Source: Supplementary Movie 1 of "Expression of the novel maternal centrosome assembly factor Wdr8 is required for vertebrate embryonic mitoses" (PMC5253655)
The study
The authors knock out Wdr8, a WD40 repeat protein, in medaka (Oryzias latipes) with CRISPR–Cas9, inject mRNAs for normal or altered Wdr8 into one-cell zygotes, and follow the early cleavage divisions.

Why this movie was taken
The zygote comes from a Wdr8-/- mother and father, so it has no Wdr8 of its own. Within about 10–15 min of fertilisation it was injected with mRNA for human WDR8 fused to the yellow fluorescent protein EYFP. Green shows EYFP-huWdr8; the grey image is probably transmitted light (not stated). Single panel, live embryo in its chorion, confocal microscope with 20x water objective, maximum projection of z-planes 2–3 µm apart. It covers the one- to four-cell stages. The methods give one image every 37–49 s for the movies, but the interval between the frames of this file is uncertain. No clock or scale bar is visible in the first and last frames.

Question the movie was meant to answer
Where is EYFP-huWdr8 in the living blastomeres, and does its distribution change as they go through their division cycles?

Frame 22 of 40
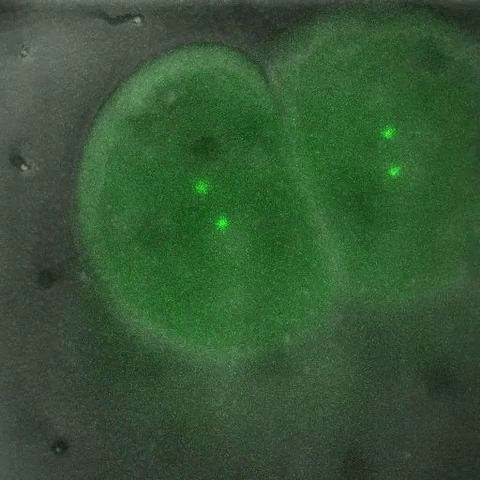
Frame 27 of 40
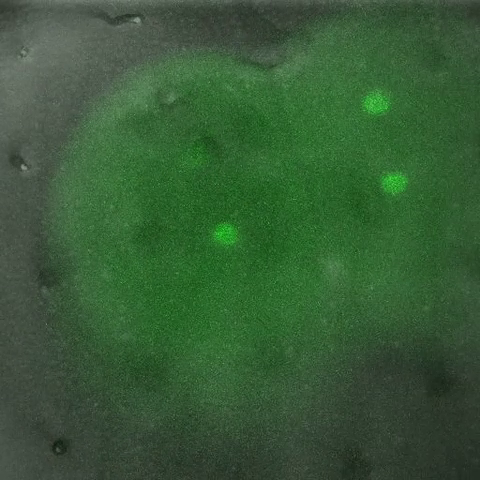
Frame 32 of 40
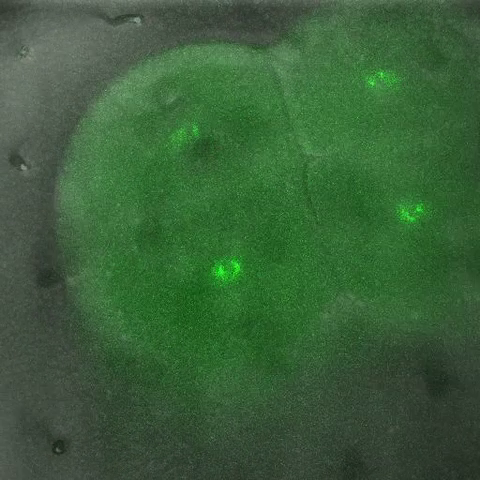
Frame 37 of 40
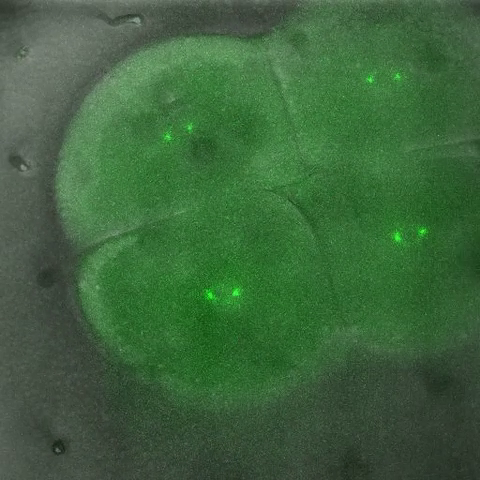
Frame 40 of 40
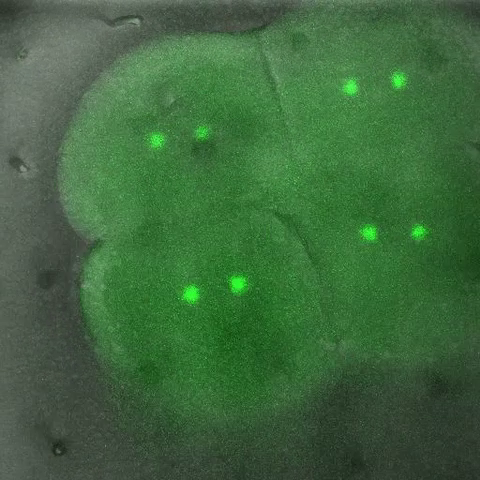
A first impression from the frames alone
The Wdr8 cloud stretches across the spindle axis before the new centrosome pair is resolved, along the line that pair later takes. Seen: each round patch widens across the spindle axis (28-29), then breaks into clumps and arcs around dim gaps (31-32), and two points emerge lying along the stretched direction (33-37). Cell A is the most informative, because its patch is oblique rather than exactly square to the spindle and its later pair has nearly the same slant. Known: medaka centrosomes normally separate across the spindle axis, and centrosome position sets the next spindle (PMC10834446). Inference: the axis of the next division may already be written in the outer material, through aster pulling, before the two points are resolved. The opposite order is also possible: unresolved centrioles part first and drag the cloud with them. SSX2IP, the Wdr8 partner, is also known from centriolar satellites, so the fragments may be satellites rather than pericentriolar scaffold.

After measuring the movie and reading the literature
Centrosome glow widens sideways before showing two points
At the end of a division in one medaka embryo, the glowing cloud of Wdr8 protein widened across the old division axis before two new centrosome points could be seen, clearly at 2 of 4 centrosomes and weakly at the other 2, roughly along the line the points later took; but the two points may already have parted unseen inside it.

What is missing comes first. The claim that the outer cloud carries the next division axis needs a centriole marker, a microtubule or aster-cutting test, and more embryos. None is available, and no other movie has this rescuing construct.

As a cell leaves mitosis its centrosome loosens and becomes two. In this embryo EYFP-huWdr8 marks the outer material. The first reader saw round patches widen across the spindle, break up, and give two points along the widened line.

The pixels support this in part. Taking each patch's earlier shape as its own null (length/width mostly 1.05-1.15), the stretch before splitting is clear at 2 of 4 centrosomes (A about 1.8-1.9, C about 1.5-1.7) and weak at 2 (B 1.1-1.3, D 1.2-1.3). All four show two or more peaks from frames 31-32. The patch axis lies within 13 degrees of the frame-35 pair in 12 of 12 cell-frames. One of two first-division centrosomes behaves alike just before splitting, after an unsteady axis.

The stronger inference is not established. All pairs lie roughly across the spindle, so a line square to the spindle predicts the patches nearly as well (7.3 against 4.8 degrees). The later pair does better in 3 of 4 cells, but exchanging cells matches as well in 2 of 24 arrangements, and pairs A and D then turn by about 20 degrees. In 3 of 4 cells two blurred sources, spaced as the later pair is, fit the supposedly single patch; D does not. So widening may be two hidden points. The gap is never darker than cytoplasm beyond noise, so a nucleus there is not shown.

The source paper prints the shapes in Fig. 2a and calls them "more dispersed". Its other main figures and Supplementary Figs 8, 10 and 11 contain no test of direction or order. Medaka centrosomes are known to part across the spindle. Worm centrosomes are flattened and torn by microtubule pulling at mitotic exit, and flattening is recorded in Ascaris, clam and sea urchin.

I conclude that a real change of shape, clear in two of four centrosomes, is a probable fish example of known centrosome flattening. Whether the cloud or the centrioles lead, and whether the cloud instructs anything, is unknown.

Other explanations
The alternatives below overlap, so their probabilities need not sum to 1.
1. Points have already parted inside the cloud. For: two-source fit works in 3 of 4 with the later spacing. Against: fails in D; widths at bound, so not unique. Needs a centrin marker. About 0.5.
2. Cloud stretches first. For: 2-4 frames of stretch before two peaks in A and C; known in worm. Against: B and D weak; resolution cannot exclude rival 1. About 0.35. That it also helps set the pair axis: about 0.12 (p about 0.08; A and D turn later; D fits the spindle perpendicular better). Needs aster cutting.
3. Daughter nucleus entering between the points makes the ring and gap. For: medaka nuclei do this. Against: 0 of 4 gaps darker than cytoplasm beyond noise, though projection could hide it. About 0.25 as contributor.
4. Satellites rather than scaffold: the label co-localises with PCM1 and SSX2IP; cannot be separated here. About 0.5.
5. Noise, compression or motion: earlier patches are near round and travel is mainly along the spindle, so below 0.05 for C and about 0.1-0.2 for the weak stretch of B and D. A's outline lies beside a dark droplet that may shape it before and during frames 28-30.

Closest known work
Nearest in organism: PMC10834446 (opened). Medaka centrosomes separate across the spindle axis after segregation (some transiently along it), then nuclei move between. Same stage and axis; differs: tubulin points, no cloud shape.
Nearest in phenomenon: PMC5829501 (opened). C. elegans posterior PCM deforms along the embryo's short axis and fragments; nocodazole makes it round. Differs: worm, SPD-5, no later pair axis in passages read.
PMC13643532 (opened): centrosome flattening in C. elegans, citing Ascaris, surf clam and sea urchins; role unknown; tags can alter it. Not fish.
PMC7147112 (opened): PCM weakens at anaphase, then is deformed by microtubule forces.
PMC9481976 (opened in part): zebrafish satellite protein Cfap53; no stretch described in passages read.
Left as new: only the measured cloud axis against the later pair axis, at 4 centrosomes of one fish embryo. Older sea-urchin papers were not openable here.

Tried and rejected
Circularised-patch noise null: too lenient, replaced by each patch's own frames 23-26, which weakened B and D. Cell A as decisive case: it fits the frame-35 pair better than the perpendicular on average, but at frame 28 it is nearer the perpendicular (2 against 11 degrees), it lies beside a droplet, and its pair turns from 32 to 10 degrees. Pairs emerging 30 degrees oblique in C and D: raw peaks suggested it, two-source fits did not for C (16 to 7 degrees); the peaks are partly ring arcs. Dark nuclear hole: not found. First-division left centrosome: too dim. Bootstrap angle error (about 1 degree) covers pixel noise only; axes change by up to 16 degrees between successive frames at 28-30.

